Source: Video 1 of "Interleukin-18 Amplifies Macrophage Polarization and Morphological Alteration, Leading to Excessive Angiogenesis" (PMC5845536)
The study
The authors grow a mouse macrophage-like cell line (RAW264.7) together with a mouse brain endothelial cell line (b.End5) to ask how macrophages pretreated with different cytokines affect angiogenesis in vitro. They use the Matrigel tube formation assay, in which endothelial cells are seeded on a gel and scored for tube-like structures.

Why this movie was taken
It is the live-cell version of that assay for macrophages pretreated for 24 h with IL-10 plus IL-18 (label at top); companion movies show untreated, IL-10 and IL-18 macrophages. Endothelial cells carry the membrane dye PKH67 (green) and macrophages PKH26 (red), seeded at 600,000 and 150,000 cells per 35-mm dish. A grey image showing cell outlines is also visible; the paper does not describe it. Single panel, widefield fluorescence microscope, 200× original magnification, z-stacks every 10 min over 16 h at 37°C; clock at lower right. The scale bar is 50 µm in the figure made from this movie.

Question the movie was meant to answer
How do the macrophages and endothelial cells move, and how are they arranged relative to each other, over 16 h of co-culture on Matrigel?

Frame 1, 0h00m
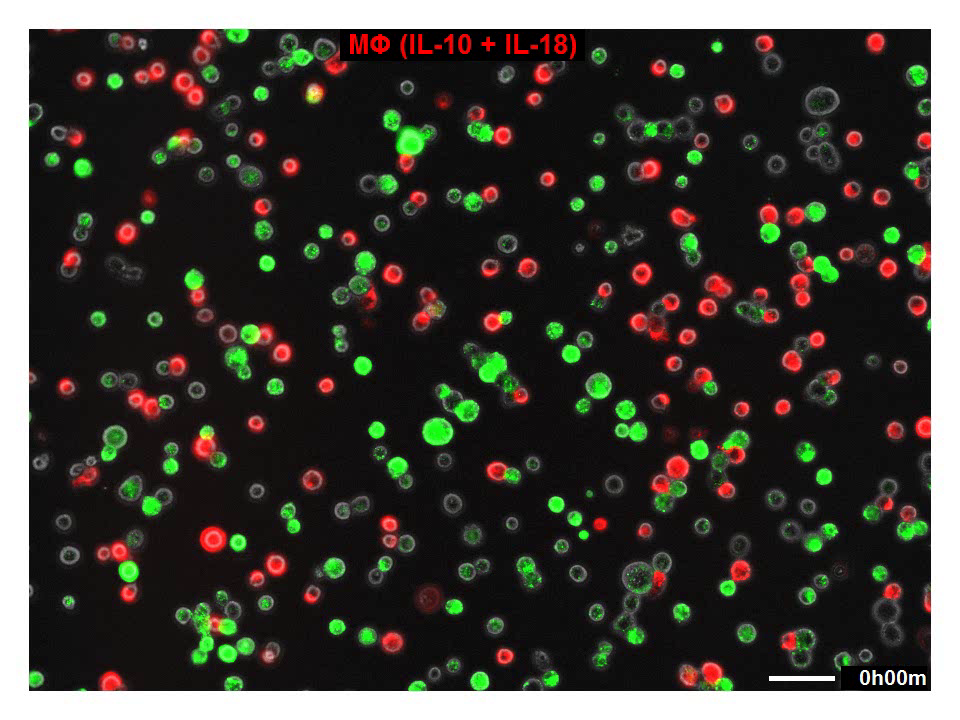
Two cell types share a Matrigel surface here: b.End5 brain endothelial cells, marked with PKH67, and RAW264.7 macrophages, marked with PKH26 after 24 h in IL-10 plus IL-18. Both dyes sit in membrane lipid, so they report which cell is which, not its activation state. Matrigel is rich in laminin and collagen IV; in other work, endothelial cells bind it through integrins, spread, pull on the gel and on each other, and line up into cords that enclose open meshes. Macrophages can influence this through secreted factors, matrix remodelling or direct contact. The movie asks where these cytokine-conditioned macrophages go while the endothelial cells organise.

At the start no network exists. Nearly all cells of both types are still round, roughly 13–15 µm across and without long protrusions, as expected of cells just settled from suspension and barely engaged with the matrix. They are scattered singly or in small clumps, and the two types are intermixed. Some macrophages already touch endothelial cells, but no more than chance settling would give. PKH67 ranges from bright, whole-cell staining to sparse puncta, and a minority of outlined cells carry almost none; these are probably poorly stained endothelial cells, so dye alone undercounts them. Even counting those, this field holds roughly 95 macrophages to 160 other cells, so macrophages are commoner here than the 4:1 seeding implies.

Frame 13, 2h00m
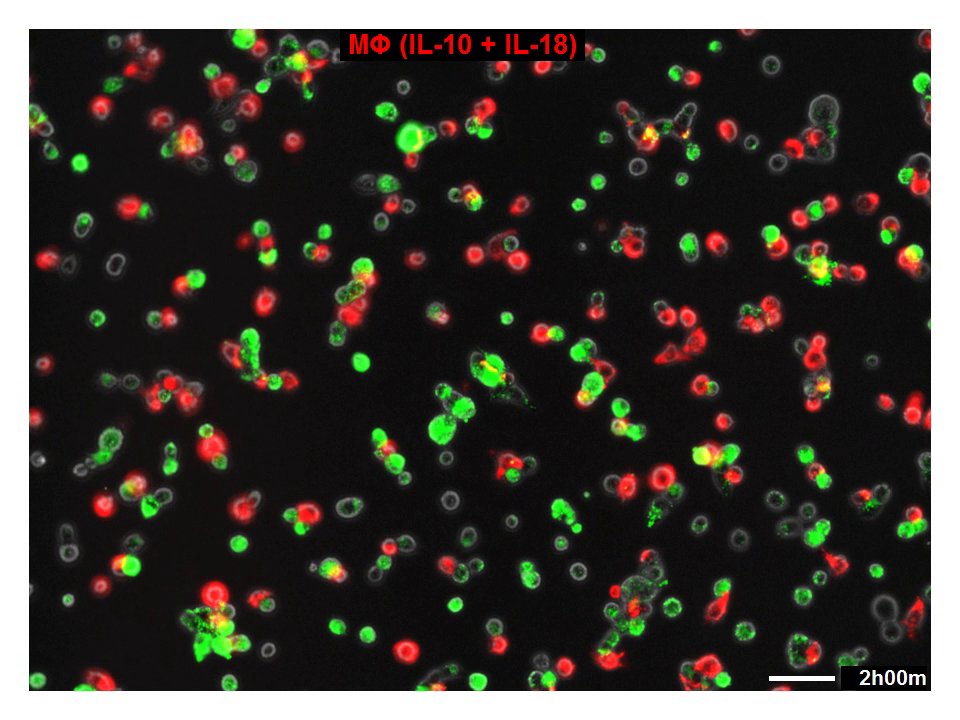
The macrophages are doing most of the moving: over these two hours they crawl across the gel and gather on the endothelial cells, which largely stay where they landed. Isolated macrophages shift by at least 3–4 µm every 10 minutes and isolated endothelial cells by less than 1 µm, and contacts between the types rise above the level that chance placement would give. Random crawling plus sticking on contact could produce the same pattern, so chemoattraction remains a guess. Some contacts also last: one macrophage below the central clump touches a small PKH67-marked cell at 0h00m, and by 2h00m it holds both that cell and a faintly stained neighbour.

Some macrophages have polarised into elongated or tapered shapes, which probably reflects actin-driven protrusion. A minority of endothelial cells begin to engage the matrix: a central clump puts out a pointed process by about 0h40m–1h00m and lengthens it through 2h00m, while a lower-left cluster compacts and spreads lobes. Most are still round and there are no cords.

PKH67 and PKH26 now overlap at many contacts. Cells stacked in depth could explain this, as could membrane transfer or engulfment; overlap alone cannot distinguish them.

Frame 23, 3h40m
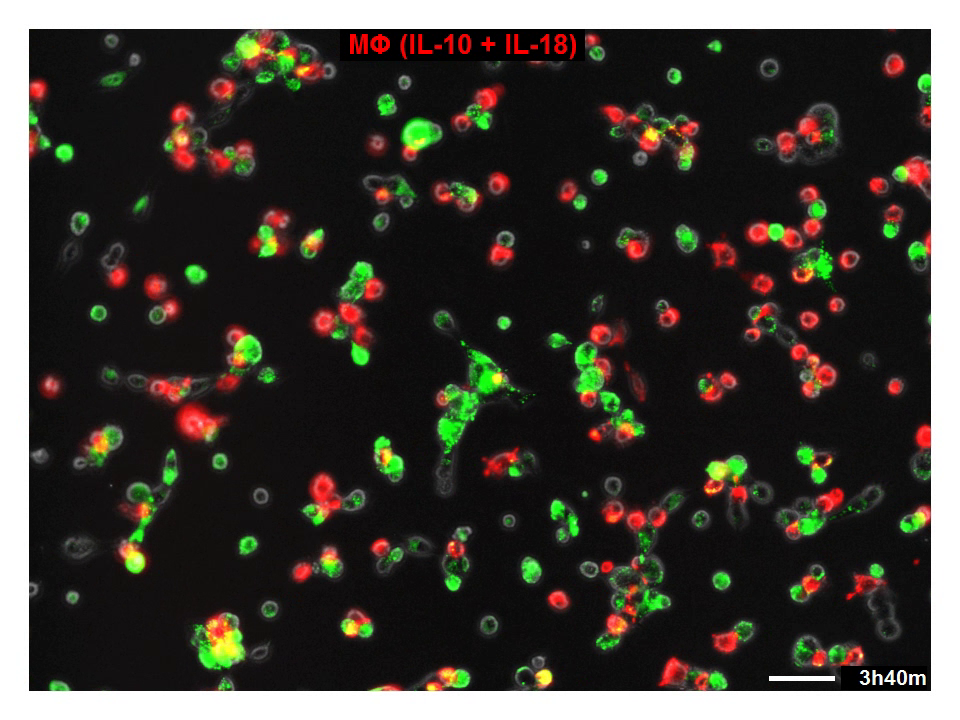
The endothelial cells now begin to build cords, moving from simple attachment to elongation and end-to-end joining. By about 3h10m the two central clumps have fused into one strand, and by 3h40m tapered cells extend it at both ends. A thin bridge appears at lower left by 2h50m, and several faintly stained cells at right stretch out and meet a cluster. Actomyosin traction on the gel probably draws neighbours together, though force is not visible here. These faint cells' elongation and joining support their being endothelial. Most single endothelial cells remain round, and the lower-left cluster has pulled in its lobes and rounded up, so assembly is local and no mesh has closed.

Macrophages keep crawling and switching between round and ragged shapes, but many stay against the strands' sides and junctions. The one below the central strand spreads long pseudopodia from about 2h40m yet never lets go of its small PKH67-marked cell and faint neighbour, so this is a sustained hold rather than a passing visit. Whether such macrophages promote joining or simply collect there is unresolved. One elongated macrophage at lower right carries overlapping PKH67 puncta near 3h10m–3h20m, which favours membrane uptake over stacking for that cell without proving it.

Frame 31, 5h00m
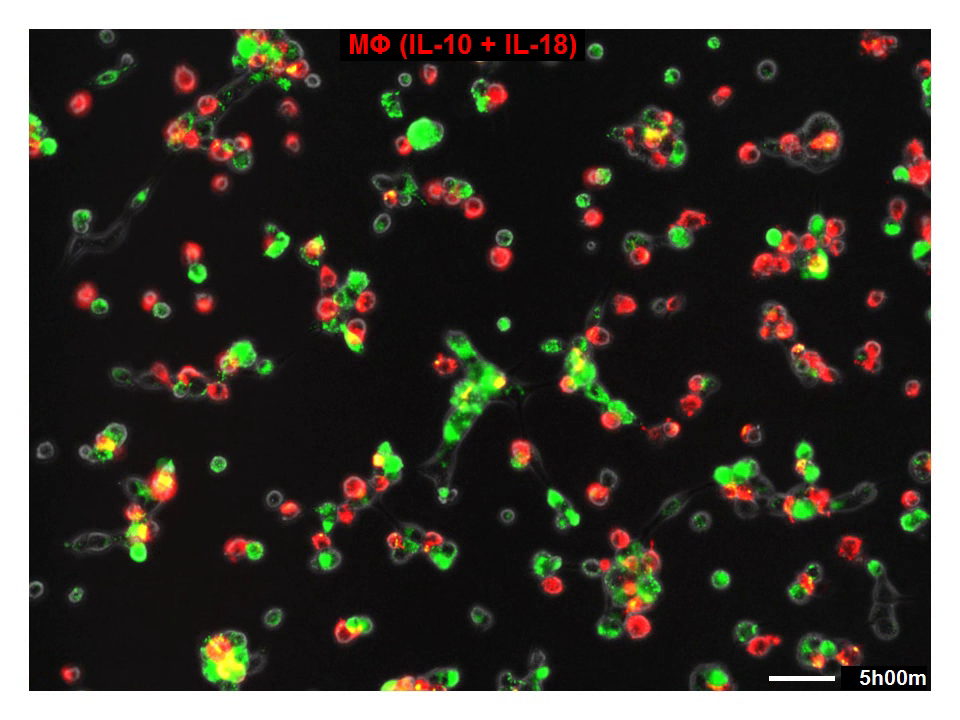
The endothelial cells are now linking their local clumps into longer cords, and tension probably drives much of this. At lower right, a faintly stained cell elongates between the large mixed cluster and its neighbour by about 4h20m, and that neighbour joins the next clump. At upper left, another stretched cell comes to bridge two clusters, and beyond them a spindle cell and two outlined cells begin to line up. The central strand draws in the tethered cell at its upper end. Below it, the faint cell held by the ragged macrophage stretches from about 4h20m, and by 5h00m its fine extensions run from the strand's process to the endothelial pair, so this link is at least partly cellular. The lines toward the adjacent strand could still be thin processes or gel pulled taut. That strand changes from a string of beads to a smoother, drawn-out cord, consistent with tighter cell–cell adhesion. Some links shorten into clumps, as at lower left, so traction also compacts cells. No mesh has clearly closed.

Macrophages still crawl, but many remain on endothelial clumps and cord junctions. The one below the central strand rounds up on the new link by 5h00m, still attached to its small PKH67-marked cell, which has moved roughly 8 µm toward the strand since 3h40m. The macrophage may be helping to bring that cell in, or the stretching endothelial cell may be pulling both; the sequence does not settle which.

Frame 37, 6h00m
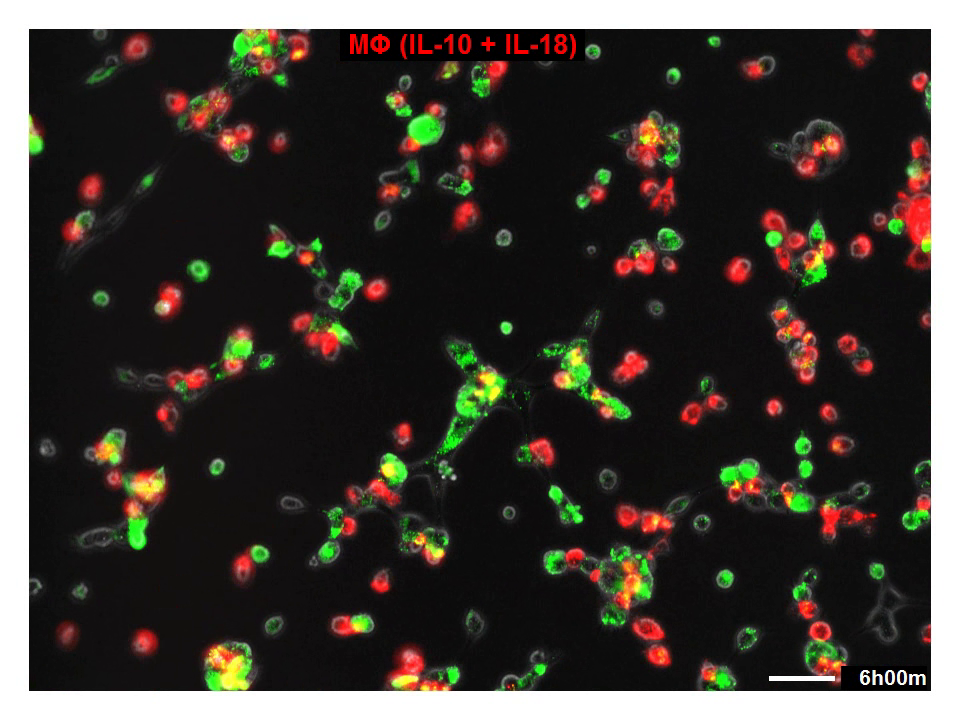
The endothelial cells are turning the centre into a branched network, while other links shorten or fail. The central strand narrows and stretches downward, joining the PKH67-bright cell beside its tip and, through faintly stained cells, the cluster below; together they nearly enclose a small gap, perhaps a first mesh. Between this strand and its right-hand neighbour, the fine lines have become a more distinct web, favouring cell processes over gel lines alone, though both may be present. At upper left, the spindle cell and the outlined cells straighten into one long, thin cord that leads to the cluster.

Elsewhere, the stretched cell beside the large lower-right cluster shortens, and its bridge to that cluster is no longer clear, so early links are reversible. Pull probably outpaces adhesion there.

Many macrophages exchange positions around more stable endothelial cells, but the one below the central strand stays. It stretches along the link by about 5h30m–5h40m, then rounds up again, still against its small PKH67-marked cell, which moves about another 6 µm up toward the web. The link itself persists, now with a faint endothelial outline along it. This fits a macrophage that holds an endothelial cell in place while a connection matures, but shortening of the endothelial link alone could draw that cell in.

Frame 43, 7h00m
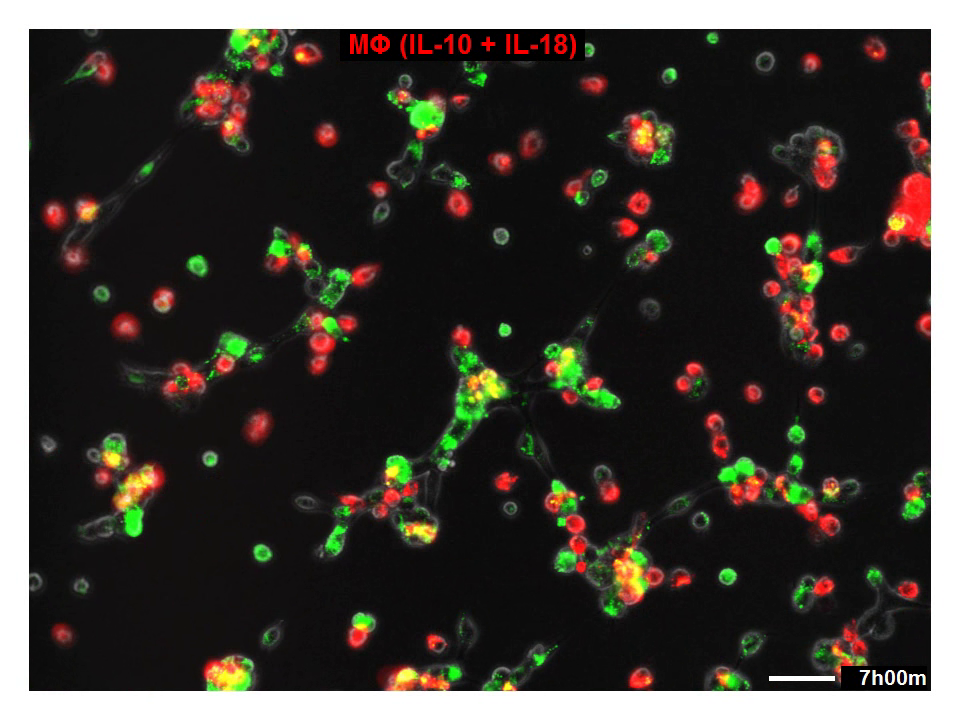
The endothelial cells are now joining separate cords into a wider network, and at least one lost connection is restored. Below the central web, the faint cell and its PKH67-marked neighbour now clearly span the link to the endothelial pair. That pair then connects with the large lower-right cluster through a chain of both cell types by 6h40m–7h00m. The stretched cell beside that cluster re-establishes its bridge, so the earlier failure was temporary; renewed protrusion and adhesion probably caught up with pull. Near the lower end of the central strand, a thin process completes the side of the small gap from about 6h20m, so a first mesh, roughly 20 µm wide, appears to close. At left, two groups join into one branching cord along an earlier fine line, while at right two mixed clusters close their gap and compact into a column.

The macrophage that had held the central link's cells since 0h00m slides down the link at about 6h30m and settles on the pair by 6h40m–6h50m. The link stays, and the PKH67-marked cell it left keeps moving toward the web, so its continued presence is not needed for either; an earlier contribution remains possible. Others sit within the lower chain, where contact alone does not show that they bear load. Several PKH67-bright single cells remain round and fixed, so recruitment is still uneven.

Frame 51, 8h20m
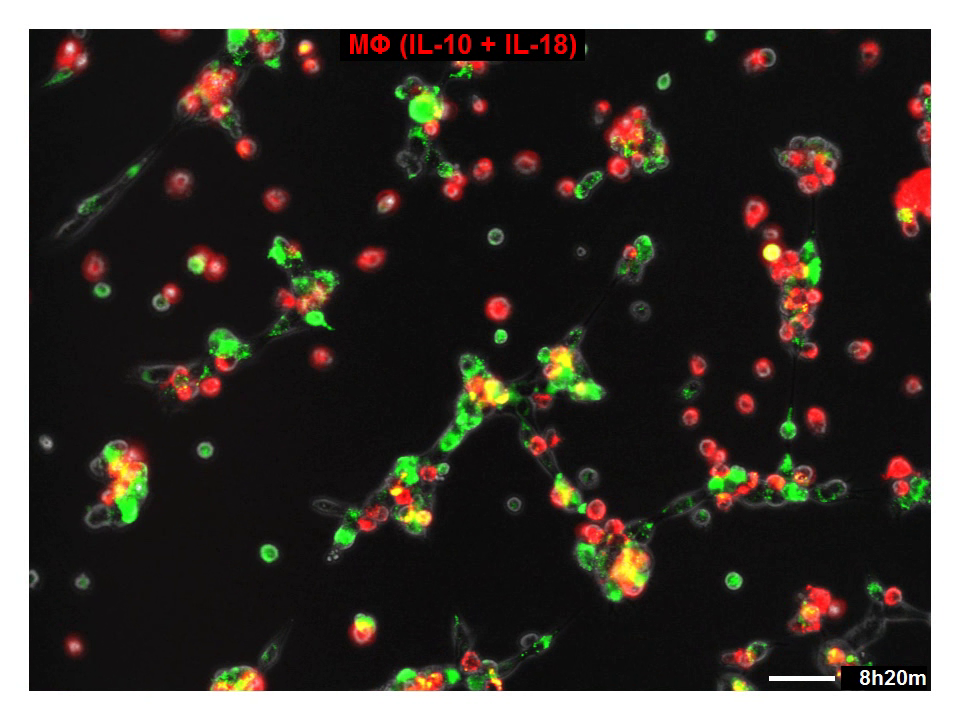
The endothelial cells are now mostly holding and tightening the network. The central strand and its lower link persist, but the small mesh near the strand's lower end fills in from about 7h20m as the cells around it draw together, and it is a clump by 8h20m; the left-hand cluster also compacts. Pull probably still exceeds spreading there. At right, a PKH67-bright cell below the mixed column keeps a process pointed up toward it, and a fine line spans the remaining gap. Another line now reaches from the lower cord toward the rightmost cluster. Either could be a thin process or tensed gel, and could guide later joining.

Macrophages leave the far end of the upper-left cord, yet its endothelial cells stay elongated, so continued contact is not needed there. Others revisit the central link. On the lower cord, PKH26 overlap appears on a PKH67-bright cell at about 7h30m and is gone by 7h50m, favouring a passing macrophage. On the column's upper edge, a round PKH67-bright cell shows PKH26 overlap from about 7h20m through 8h20m; stacking, membrane transfer or engulfment could each explain it.

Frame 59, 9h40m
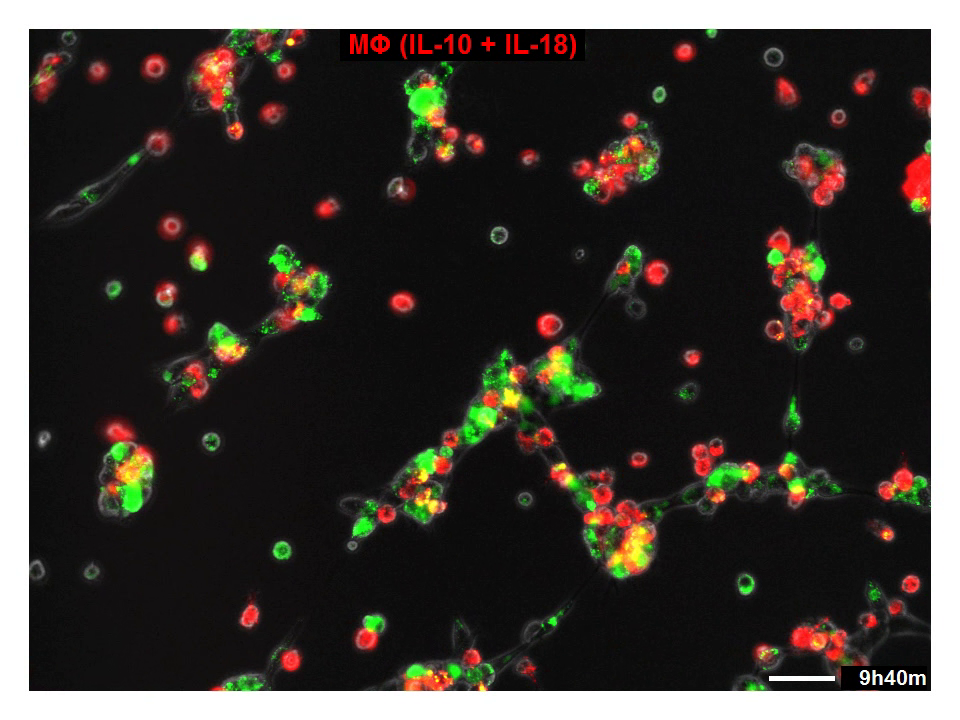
The endothelial cells are now turning fine lines between clusters into cell-bearing bridges, so the network gains connections while its clumps keep tightening. At right, the PKH67-bright cell below the mixed column changes from round to spindle-shaped by 9h40m, as the column and lower cord taper toward it. The line there probably guided or anchored its elongation; a continuous cellular bridge is not yet certain. Similar stretching strengthens the link from the lower cord to the rightmost cluster and from the large lower cluster to the cells below it. Meanwhile, the upper cluster takes in a neighbouring endothelial cell by about 9h20m, with macrophages packed between the two, and the left-hand cluster rounds into a compact mass, consistent with continued cell–cell pull.

Macrophages continue to turn over along cords and clumps, but none stays on the spindle cell as it elongates, so sustained contact is not needed there. The round PKH67-bright cell on the column loses most of its PKH26 overlap by 8h40m and stays round and bright, so an overlying macrophage that moved on is likelier than engulfment.

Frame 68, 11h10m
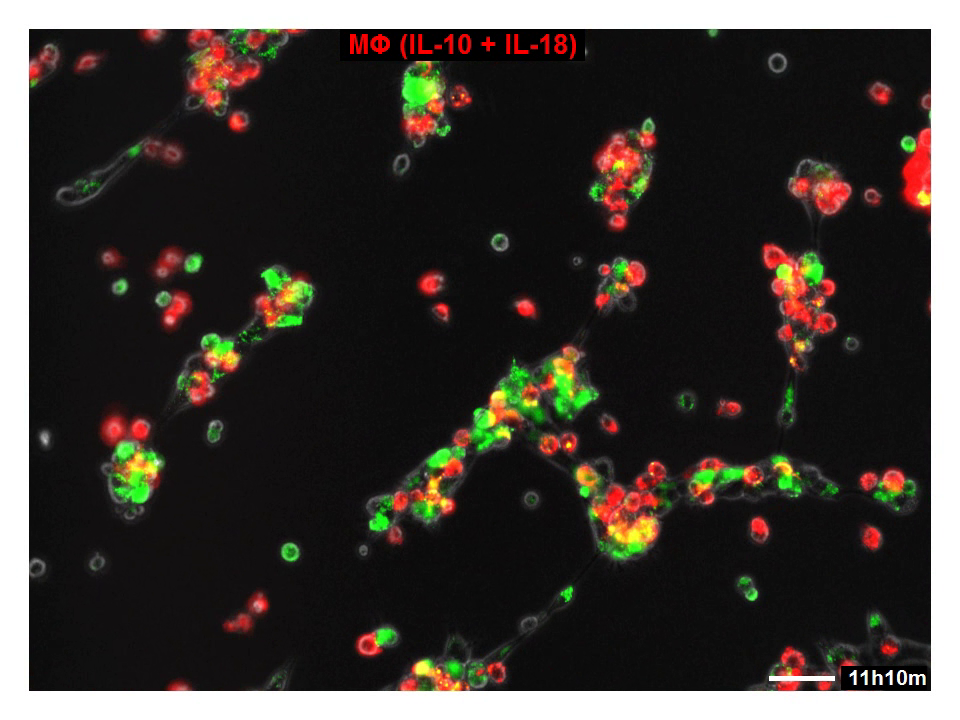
The endothelial network is mostly holding its layout under tension, while its thinner links are remodelled. The central link loses its bulky endothelial cells as they bunch at its lower end, into the large cluster, but a thin outlined endothelial sheet still spans it. Below that cluster, the stretched bridge persists and its PKH67-bright portion shifts upward by about 20 µm, consistent with pull between the two clusters. The spindle cell below the right-hand column turns its upper line into a double-edged, tapering process that reaches the column by about 10h40m–11h10m; toward the lower cord only a thin line is visible, so the full connection remains tentative. At upper left, the cord's far tip changes from tapered to blunt and draws back by roughly a cell diameter, suggesting partial loss of grip on the gel.

Macrophages seem to use links as tracks or sticking sites: one, carrying PKH67 puncta, sits on the line below the column from about 10h00m, and others follow as the column's lower end tapers. Macrophages also gather on the endothelial outpost above the central web, which shortens and becomes more rounded by 11h10m. Their contact precedes this rounding, but the tether persists; whether they cause it or simply collect on a retracting cell is unresolved.

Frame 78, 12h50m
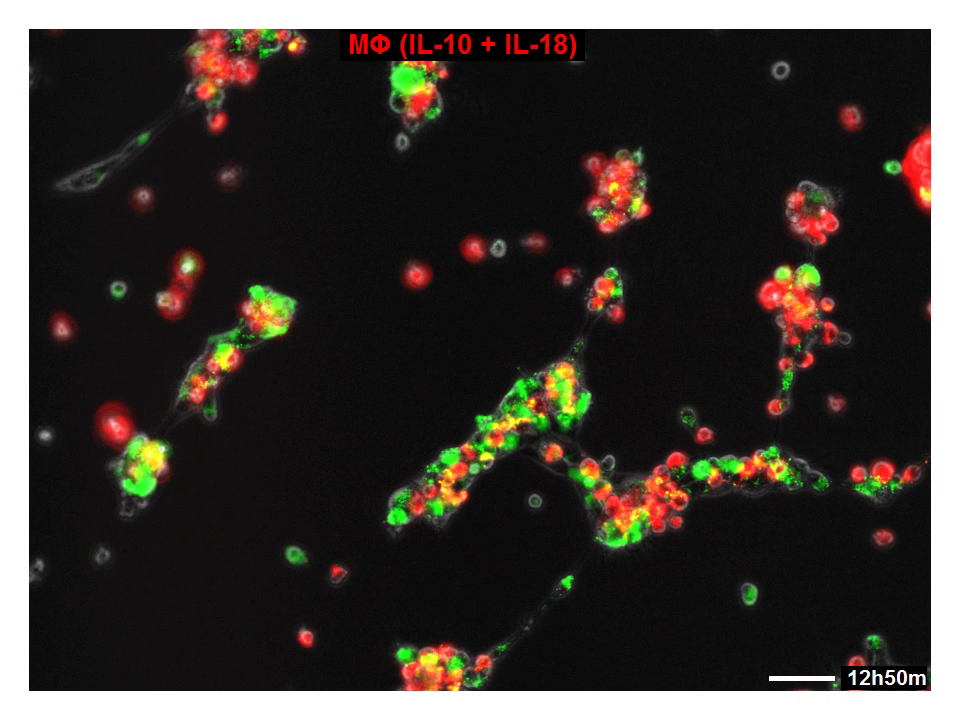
The endothelial network is consolidating along its existing routes: cords get smoother and narrower, but no new mesh closes. The central strand loses its ragged outline and becomes a more even cord, consistent with cells packing together under actomyosin tension. Its upper end tapers into the tether, and from about 11h50m–12h00m PKH67 appears along it, so this line now holds endothelial material reaching toward the outpost. The outpost elongates again, and a faint line may join it to the upper cluster. The spindle cell pulls its lower end up by roughly 13 µm between 11h20m and 11h30m and broadens against the column; by 12h20m the two share one smooth outline, so the cell has become the column's tail while a fine line still runs down to the lower cord. The bridge below the large cluster thins but holds. The upper-left tip narrows without retreating much further, so its loss of grip was limited.

Macrophages still come and go, gathering on the large cluster. One leaves the central link carrying a compact PKH67-positive spot and keeps it as it crawls free over about 11h20m–11h50m, which favours uptake or transfer over stacking; a loose PKH67-bright particle lay near it just before, so picked-up debris is as likely as living endothelial membrane.

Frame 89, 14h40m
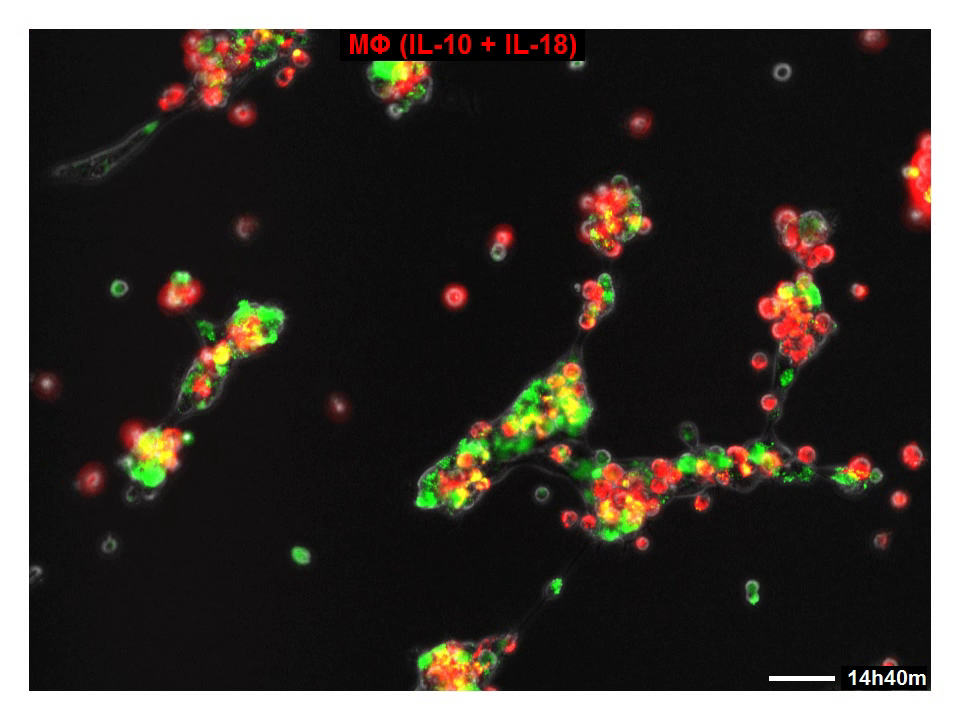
The endothelial cells are shortening and thickening their cords while a tentative bridge firms up. The central strand's free end draws in by roughly 25 µm as its upper part broadens, and the upper cluster moves about 20 µm toward the outpost. Nearby single cells shift only a few micrometres, so this looks like contraction along the cords and tethers rather than drift.

Below the right-hand column, the tail formed by the spindle cell reaches down as the lower cord rises to a peak beneath it, and by 14h20m–14h40m outlined endothelial edges nearly join the two. Both ends therefore now contribute, and the line between them is probably being replaced by, or covered with, cell. The rightmost cluster moves toward the lower cord and joins it more closely. A faintly stained single cell extends a tail to that cord by about 13h30m–13h40m, then moves closer, so recruitment continues late.

Macrophages remain rounded and mobile on these structures. One overlaps the recruited cell at about 14h00m, after its tail forms, so that visit did not start the extension.

